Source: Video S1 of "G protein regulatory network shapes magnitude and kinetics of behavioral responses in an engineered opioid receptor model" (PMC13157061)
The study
The authors use C. elegans carrying a transgene for the mammalian (mouse) mu-opioid receptor throughout the nervous system ("tgMOR"), and test how G proteins and their RGS regulators affect the worms' locomotion in liquid after the opioid fentanyl.

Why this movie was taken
It is the vehicle (no drug) control for a companion movie of fentanyl-treated tgMOR worms. A young adult tgMOR worm is in liquid in a round well of a 96-well plate lid, about 10 min after adding vehicle (M9 buffer with 0.01% Tween-20). A cat whisker, the thin dark tapered object entering from the right, is used as a touch stimulus. Plain transmitted light through a stereomicroscope; no fluorescent marker is shown. One main view; parts of neighbouring wells show at the edges. The printed label reads "tgMOR 10-min post-vehicle application". The movie is stated to be 15 s long (451 frames, so about 30 per second if played in real time). No clock or scale bar is visible in the frames supplied.

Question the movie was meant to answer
How does a vehicle-treated tgMOR worm behave in liquid, and does its behaviour change or not when it is touched?

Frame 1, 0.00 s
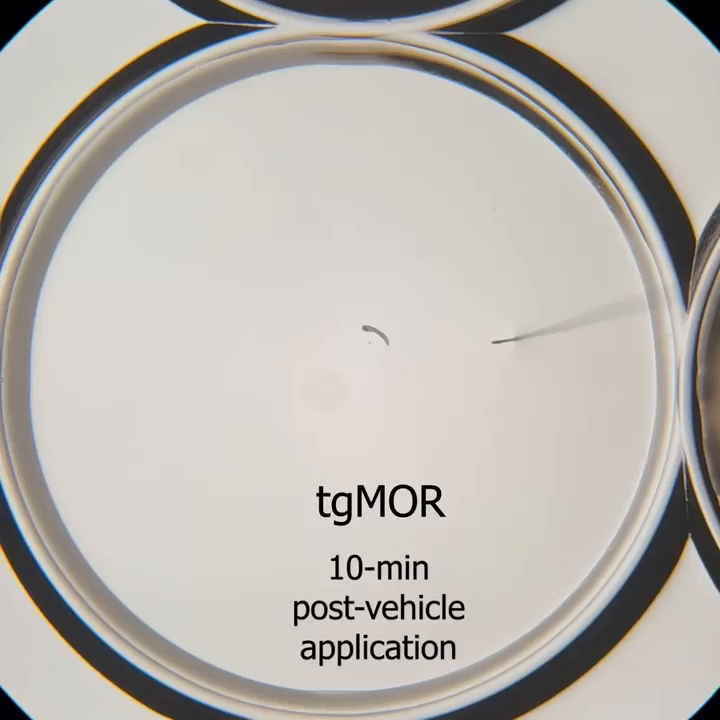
The system is a young adult worm whose nervous system carries a mammalian mu-opioid receptor, suspended in liquid that gives its body little resistance. In C. elegans generally, swimming comes from alternating contraction of dorsal and ventral body-wall muscles. Cholinergic motor neurons excite one side while GABAergic neurons relax the other, so the body flips between opposite C-shaped bends, often one to two cycles per second. Gentle touch is sensed by mechanosensory neurons along the body wall, which act through command interneurons to bias the worm toward forward or backward movement.

The added receptor is expected to couple to inhibitory Gi/o proteins such as GOA-1, which reduce transmitter release, while RGS proteins end that signal by speeding GTP hydrolysis. With vehicle and no fentanyl, this brake should be largely unengaged, so the worm tests whether carrying the receptor leaves swimming and touch responses intact.

Here the worm shows a single shallow arc near the middle of the well and has not been touched. It spans only about a twentieth of the well's width, short and thick for an adult, so part of the body is probably tilted out of the plane. The whisker tip is about three of these visible lengths away, which is probably nearer one and a half true body lengths. The bend fits one phase of a swimming stroke, but a paused worm could look the same; only later frames can show whether the bend reverses.

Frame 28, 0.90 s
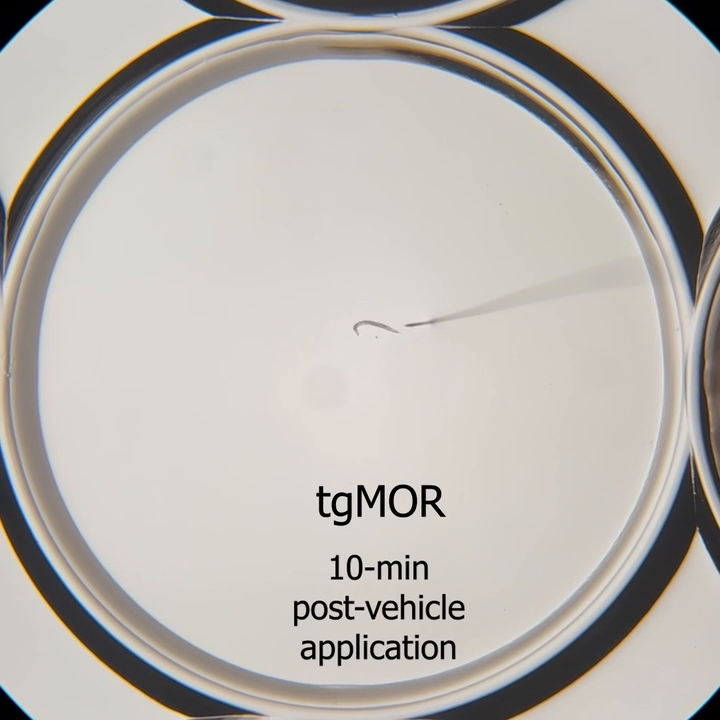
The worm is actively bending before the whisker reaches it, so it is not paused. Its body tightens from the shallow arc into a hook by about 0.47 s, then opens into a broad arch and is almost straight by 0.67 s, when the whisker tip first meets the end nearest it. Body-wall muscle on one side is probably shortening and then relaxing as the opposite side takes over. Rapid bending this soon suggests that motor neuron output is not strongly braked in vehicle.

The visible body doubles in length as it opens, so this first stroke began partly out of the plane and cannot be compared in size with later ones.

The tip meets the same end again at 0.73-0.77 s and 0.87 s, with small gaps between, so the contact is a series of light taps. From about 0.80 s the far end curls over, and by 0.90 s it has hooked. That hook could be a touch response or simply the next stroke; head and tail cannot be told apart, and no full C-bend to the opposite side is seen yet.

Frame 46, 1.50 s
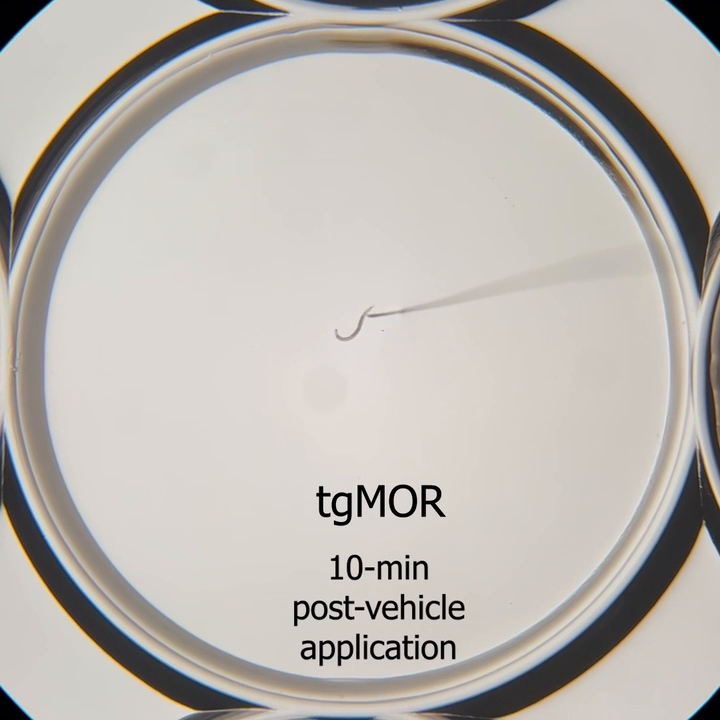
The worm is now switching its bend to the opposite side, the dorsal-ventral alternation that earlier frames could not confirm. The hook at the end far from the whisker deepens into a full C by about 1.10 s. That end then swings out and curls the other way, making an S by 1.30 s, and by 1.50 s the reversed bend fills roughly half the body while the old curve is reduced to the whisker end.

Each bend starts at the far end and travels toward the whisker. In forward swimming, C. elegans bends spread from head to tail, so the far end is probably the head and the whisker is at the tail. Opposing muscle groups therefore seem to be driven in sequence, at a pace near one cycle per second, consistent with little opioid brake.

The whisker tip meets or overlaps the body through most of this interval, and bending continues. The worm also shifts away by about half a body length, but swimming and pushing cannot be separated, and no clear touch-evoked change stands out.

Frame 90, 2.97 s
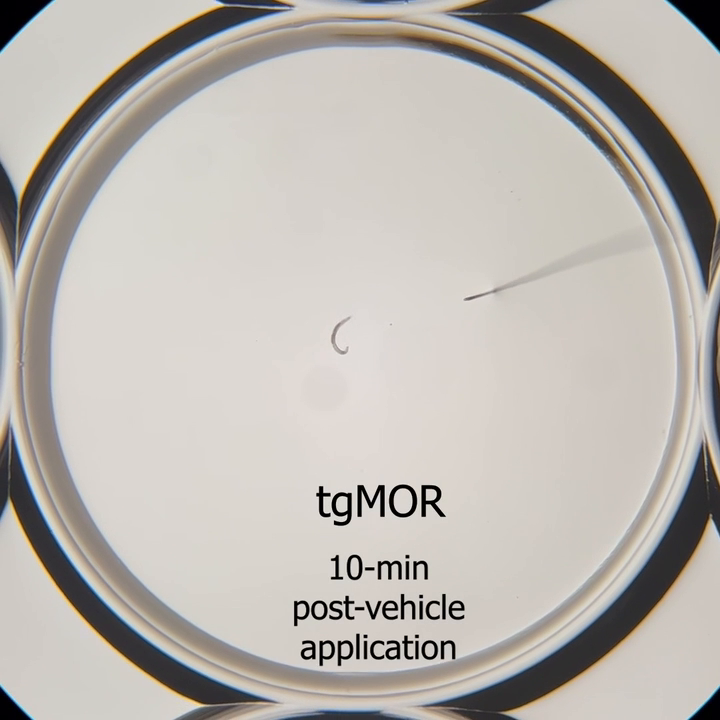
The worm keeps swimming after the whisker leaves, so the rhythm is being driven from within rather than imposed by pushing. At 1.73 s the whisker tip crosses the end nearest it; by 2.00 s it has pulled clear, and the worm is already in a C opening toward the whisker. The end away from the whisker then swings out and, by 2.47 s, hooks the opposite way. The body straightens through a shallow S at 2.73 s and returns to the first C by 2.97 s.

That is one full dorsal-ventral cycle in about one second, similar to the earlier pace. The far end again leads each switch, strengthening the guess that it is the head. Alternating excitation and relaxation of opposing muscles probably remain intact, as expected if the unliganded receptor provides little Gi/o braking.

The worm shows no obvious pause, reversal or escape after contact. A brief change in speed could be missed between sampled frames.

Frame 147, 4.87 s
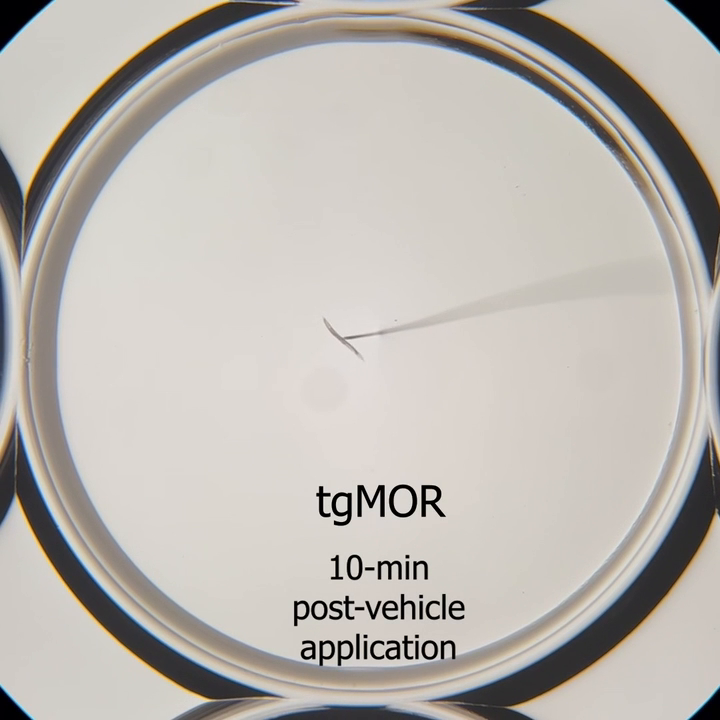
The worm breaks from its regular strokes into one deep, one-sided bend that turns its head around toward the whisker. The end that has led every bend, the likely head, curls inward from 3.0 s until the body forms a closed loop at about 3.60 s. It then slides out of the loop on the whisker side by 3.87 s. The same side stays bent for over 0.6 s, longer than the roughly half-second strokes before, so muscles there were probably driven hard while the opposite side stayed relaxed. In C. elegans, such coils resemble omega turns, which reorient the animal. The whisker is clear of the body throughout, so contact did not trigger this one at that moment, although liquid moved by the whisker or a delayed effect of the earlier touch could contribute.

The body uncoils through an S by 4.23 s, again led by that end, so the bend propagates normally toward the rear. It looks nearly straight from about 4.43 s, but its visible length then falls by more than a third by 4.73 s and its head end turns blunt and dark. The head is therefore probably bending toward or away from the viewer, and the worm is not simply resting. The whisker first meets the front half at about 4.77 s and the midbody at 4.87 s, when the body has lengthened again. The straight posture came before contact, so touch did not cause it.

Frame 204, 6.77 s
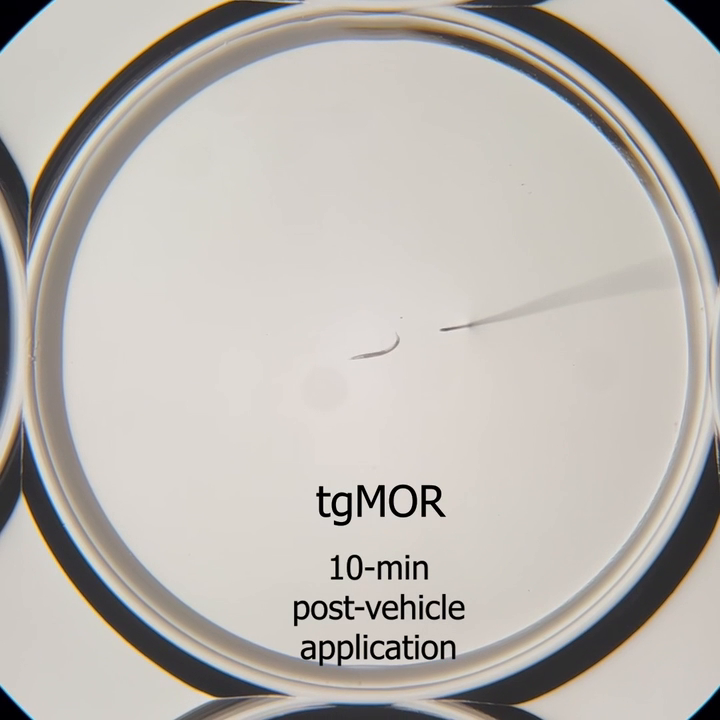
The worm goes straight back to full alternating bends, so the nearly straight posture at the second contact was not a lasting arrest. With the whisker still against the midbody, the presumed head starts to hook at 4.97 s, about 0.2 s after first contact, and the body is in a C by 5.20 s. After the whisker clears at about 5.33 s, the worm passes through an S at 5.50 s to the opposite C at 5.80 s, then through another S back to the first C by 6.40 s. That cycle takes about 1.2 s, a little slower than the earlier one, so the motor circuit probably still excites and relaxes the two muscle sides in turn. Touch could have prompted the first of these strokes, but a stroke was due anyway.

Every new bend appears at the end nearer the whisker and travels to the rear. This is the same end that led before the coil, so the coil has turned the presumed head toward the whisker and the worm is swimming forward, not backing away. Near 6.67 s the body straightens and the head then hooks to the same side again, so one opposite stroke is skipped.

The worm shifts about half a body length toward the whisker, roughly half of it during contact and the rest while swimming freely, so drag explains only part.

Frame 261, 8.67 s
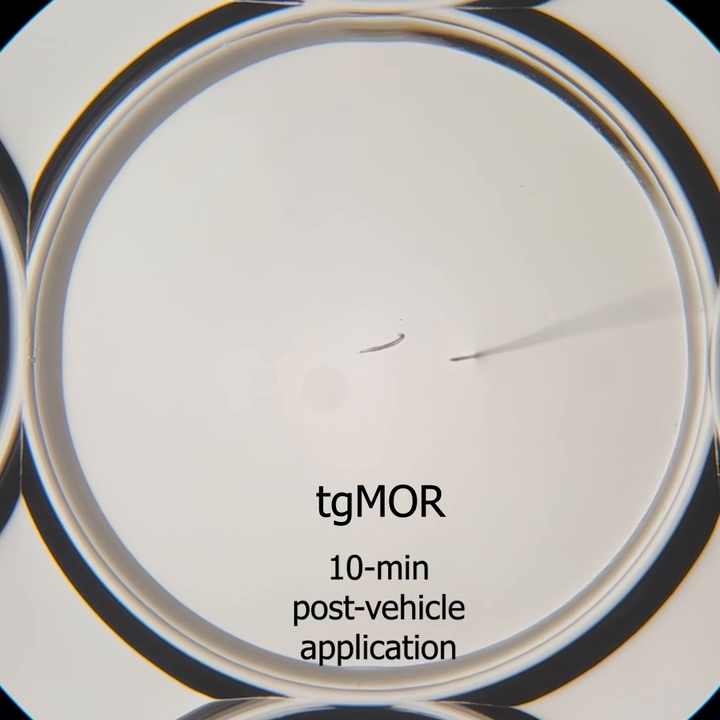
The worm keeps alternating its bends through a third contact, so touch neither stops swimming nor visibly starts an escape. Before contact, an S at 7.07 s becomes a full C at 7.40 s. The head has begun to swing the other way when the whisker meets it at about 7.63 s; the opposite curve is established by 7.73 s and deepens into a U across the whisker by 8.00 s. The head flips back from about 8.07 s while the whisker still lies across the body. With the whisker clear at 8.27 s, the worm is in an S much like that at about 7.1 s, so one cycle took about 1.1 s and the rhythm carried on through the contact. The opposing muscle sides are probably still being driven in turn.

The same end leads every switch before, during and after contact, so the worm keeps swimming forward with its presumed head toward the whisker and does not reverse. In C. elegans generally, touch to the front half often triggers backing, so its absence here suggests that this contact was too weak to override swimming or that a brief response was missed.

From 8.53 s the head hooks while the rest looks almost straight, and the visible body shortens, so this stroke is probably partly out of the plane. The worm gains little ground despite vigorous bending.

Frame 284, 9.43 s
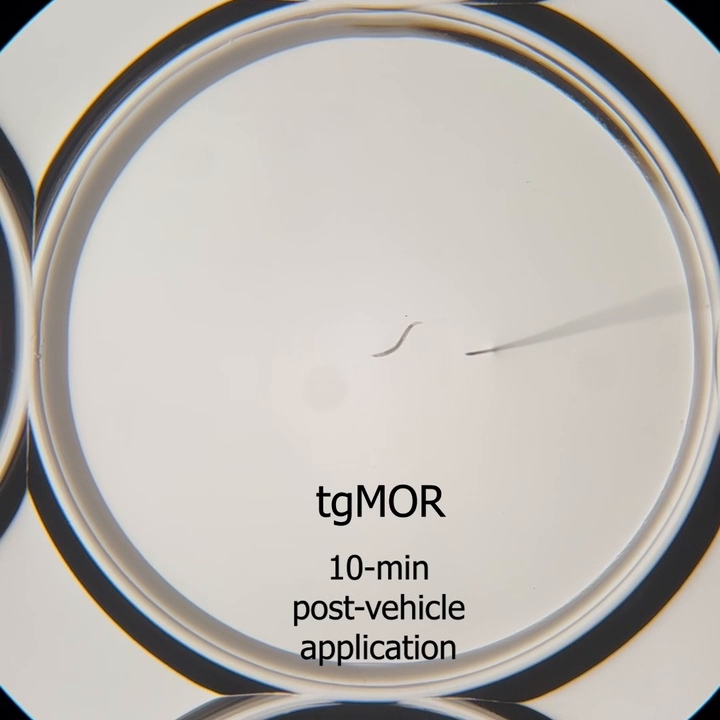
The worm keeps bending freely between touches, but much of this stretch happens out of the viewing plane. The head hooks at 8.67 s, straightens through a slight S at 8.93-9.00 s, and hooks to the same side again at 9.17-9.30 s, before a clear S at 9.43 s. No full C to the opposite side forms between the two hooks. At each hook the visible body shrinks to about two-thirds of its full length and the head end looks blunt and dark, so the head is probably pointing toward or away from the viewer.

The two hooks are half a second apart, but without an opposite bend between them this cannot be counted as a full cycle. The worm may have rolled so that its dorsal-ventral bends lie in depth, in which case the hooks could be successive half-strokes of a cycle near one second. Other work describes wild-type worms mixing left-right head bends and rolls into ordinary swimming (PMC12593005), which would also fit. This view cannot separate the two.

The whisker stays clear throughout, so motor circuits are driving the bends, probably with little opioid brake. Bends still start at the presumed head and pass to the rear, and the worm moves slightly headward.

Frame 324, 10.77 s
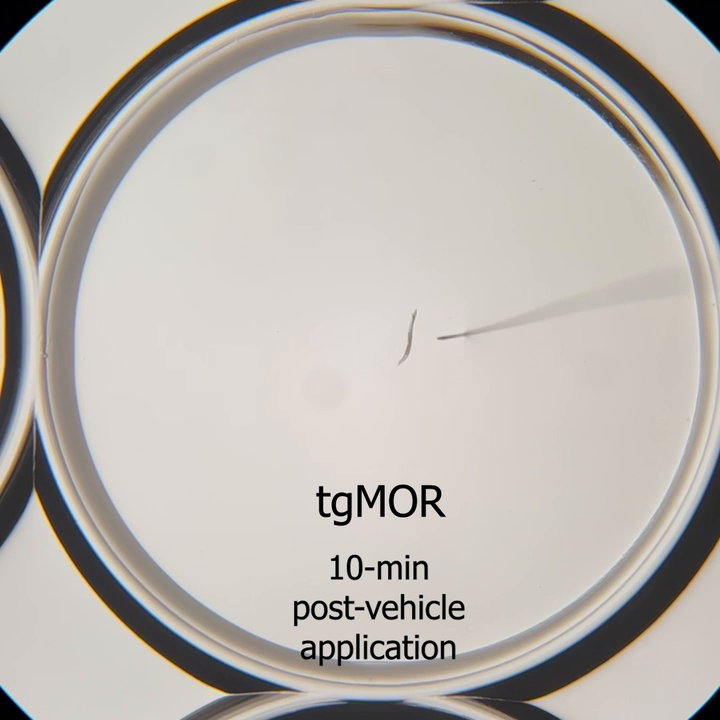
The worm makes a second deep, one-sided turn with no touch to trigger it at that moment, which fits self-generated steering. The S becomes a full C by 9.67 s, fully in view again. The head then flips the other way by 9.87 s while the rear keeps the old curve, and by 10.10 s the opposite C is complete. This clear reversal again starts at the end nearer the whisker, the presumed head.

That bend tightens into a hook and is still held at 10.53 s. The head region stays bent to one side for about 0.8 s, roughly twice an ordinary half-stroke, and bending nearly stops while the hook is held. Muscles on that side probably stayed excited while the opposing side was inhibited, as in a shallower version of the earlier coil. By 10.77 s the body is nearly straight and its axis has rotated, consistent with reorientation.

The whisker is close but still clear, so liquid movement or a lingering response to the third touch cannot be excluded. Flexible, vigorous bending suggests little opioid brake.

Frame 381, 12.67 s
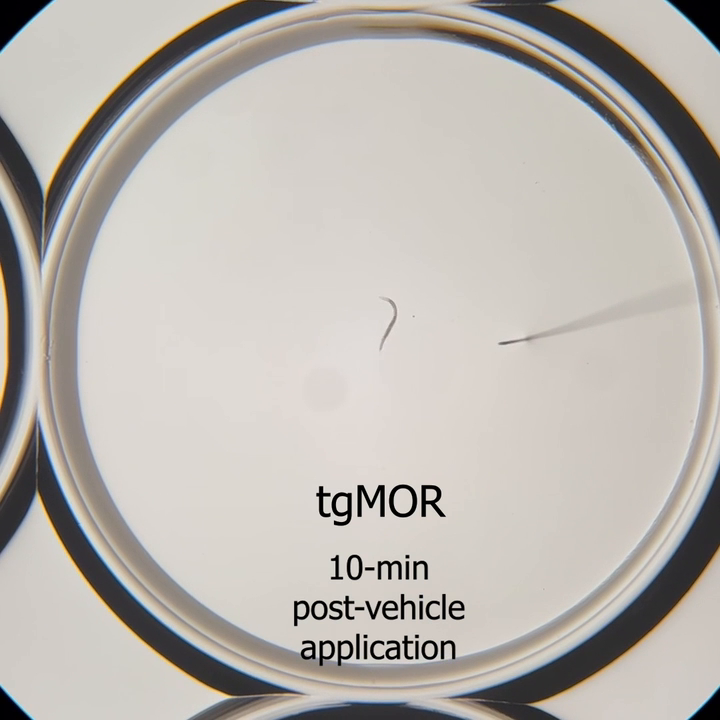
The worm answers, or at least follows, a fourth contact with a strong bend and then swims on. The whisker meets its midbody at about 10.90 s, when the body is nearly straight. The head is already swinging over by 11.07 s, and by 11.33-11.40 s, with the whisker clear, the worm has curled into a tight C. Touch neurons may have boosted that stroke through the command interneurons. However, the two earlier deep bends arose without contact, so this one could be spontaneous.

The curl is not held. By 11.63 s the body is straight, and the head then hooks to the same side again by about 11.87 s, with the visible body shortened to about three-quarters, so an opposite stroke was either skipped or made out of the plane. From there the alternation is plain: a C at 12.03 s, the opposite C at about 12.37 s, and the next hook on the first side at 12.67 s. Successive hooks on one side are about 0.85 s apart, a little over one cycle per second. The same end leads each time, so it is probably the head.

The worm ends about half a body length farther from the whisker, but that shift happened while the whisker was against it, so pushing explains it better than escape. Excitation and relaxation still alternate between muscle sides, as expected with little opioid brake.

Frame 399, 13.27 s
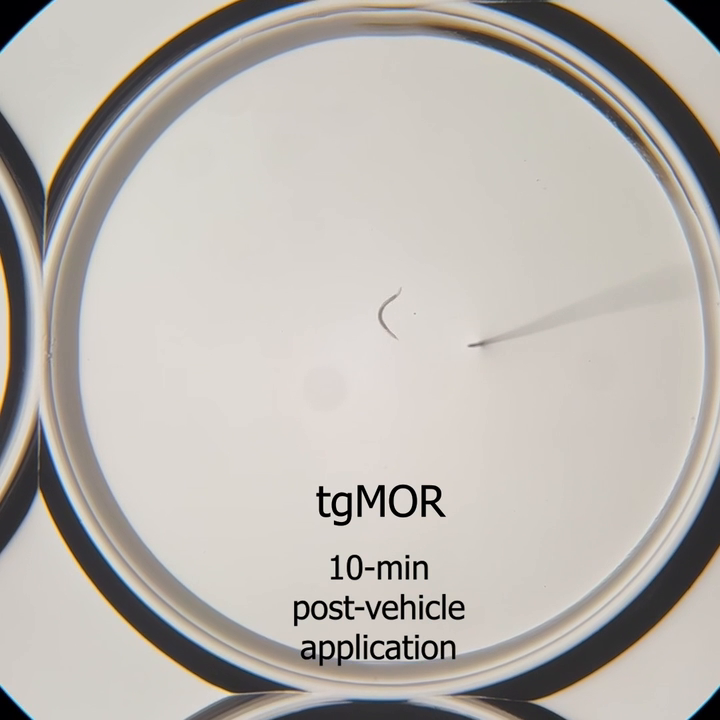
The worm swims freely, well clear of the whisker, and one complete switch between its two muscle sides can be followed. The end farther from the whisker tip is hooked at 12.67 s. The curve spreads into a C by 12.77 s and has moved toward the midbody by 12.87 s, while the leading end straightens. That end then bends the other way, making an S at 12.97 s. It hooks at 13.07 s, and the opposite C fills the body by 13.17 s. By 13.27 s its tip is already swinging out again.

The two hooks are about 0.4 s apart, so a full cycle takes about 0.8 s, the same pace as the strokes just before. The orderly wave strengthens the case that this end is the head and the worm is swimming forward, though it barely advances. With no touch to drive it, the motor circuit is generating this rhythm itself, as expected if the unliganded receptor leaves transmitter release largely unbraked.

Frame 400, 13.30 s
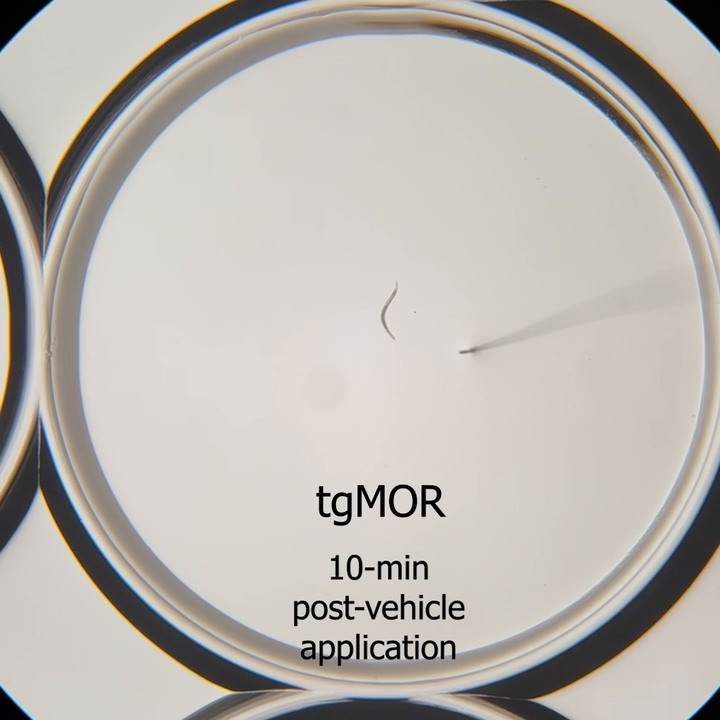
The worm is partway through its next switch of muscle sides, and this single-frame step (about 0.03 s) catches the C relaxing. The body opens into a shallower arc with its two ends farther apart. The end farther from the whisker, the likely head, continues the outward swing begun by 13.27 s, and its tip now points along the body axis or slightly past it. The midbody and the other end still keep the old curve, so the change again leads from the presumed head.

Muscles on the inner side of the C are probably starting to relax near the head while the opposing side is recruited, although elastic recoil of the body could contribute to the straightening.

The whisker moves closer but remains about a body length away. Since the swing was already under way, touch is not needed to explain it. One frame cannot refine the cycle rate or show a response to the approaching whisker.

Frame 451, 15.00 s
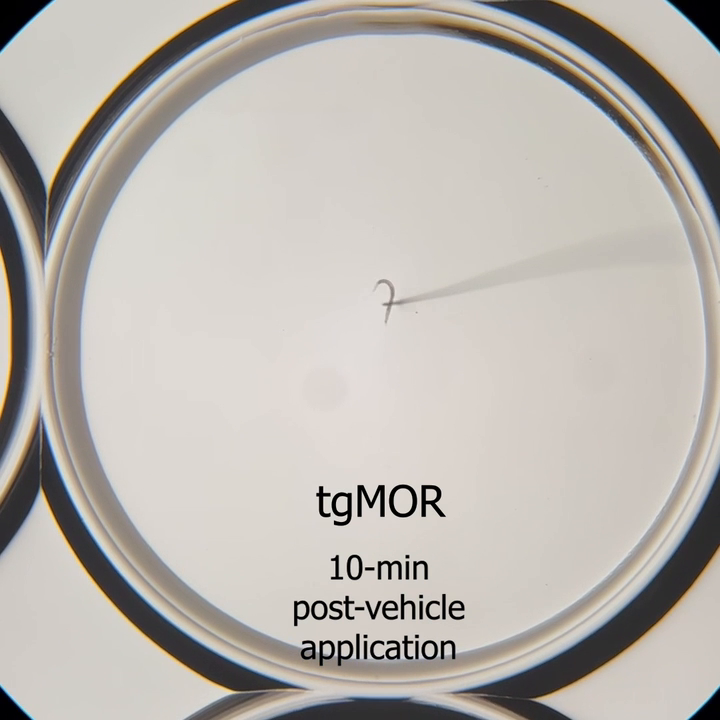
The worm stays active through two more contacts and ends the movie still bending. The head-end swing seen at 13.30 s becomes a hooked C to the opposite side by 13.60 s, then loosens into a shallow S at 13.87 s. The body looks nearly straight from about 13.97 s, just before the whisker reaches its rear at 14.07 s, so contact did not cause that posture. The whisker then lies across or against the worm until about 14.53 s, and the body shows only shallow bends.

That is not simple stillness: the head hooks at 14.07 s and again at about 14.40 s, with a straight phase between. Around each hook the visible body is clearly shortened, to about 60% of its full length near 14.5 s. Part of the bending is probably out of the plane; restraint by the whisker could add to this.

As the whisker withdraws, the worm shows a C at 14.60 s that is concentrated toward the presumed tail by 14.73 s. By 14.90 s the presumed head has hooked the other way, before the whisker meets the midbody again at 14.97 s. Opposing muscles are therefore still recruited in turn, probably from the head backward.

Across the movie, touch produces no lasting arrest, no reversal and no sustained escape; the worm swims before, between and after contacts. That fits an unliganded receptor leaving motor transmission largely unbraked, although showing a Gi/o effect requires the fentanyl comparison.

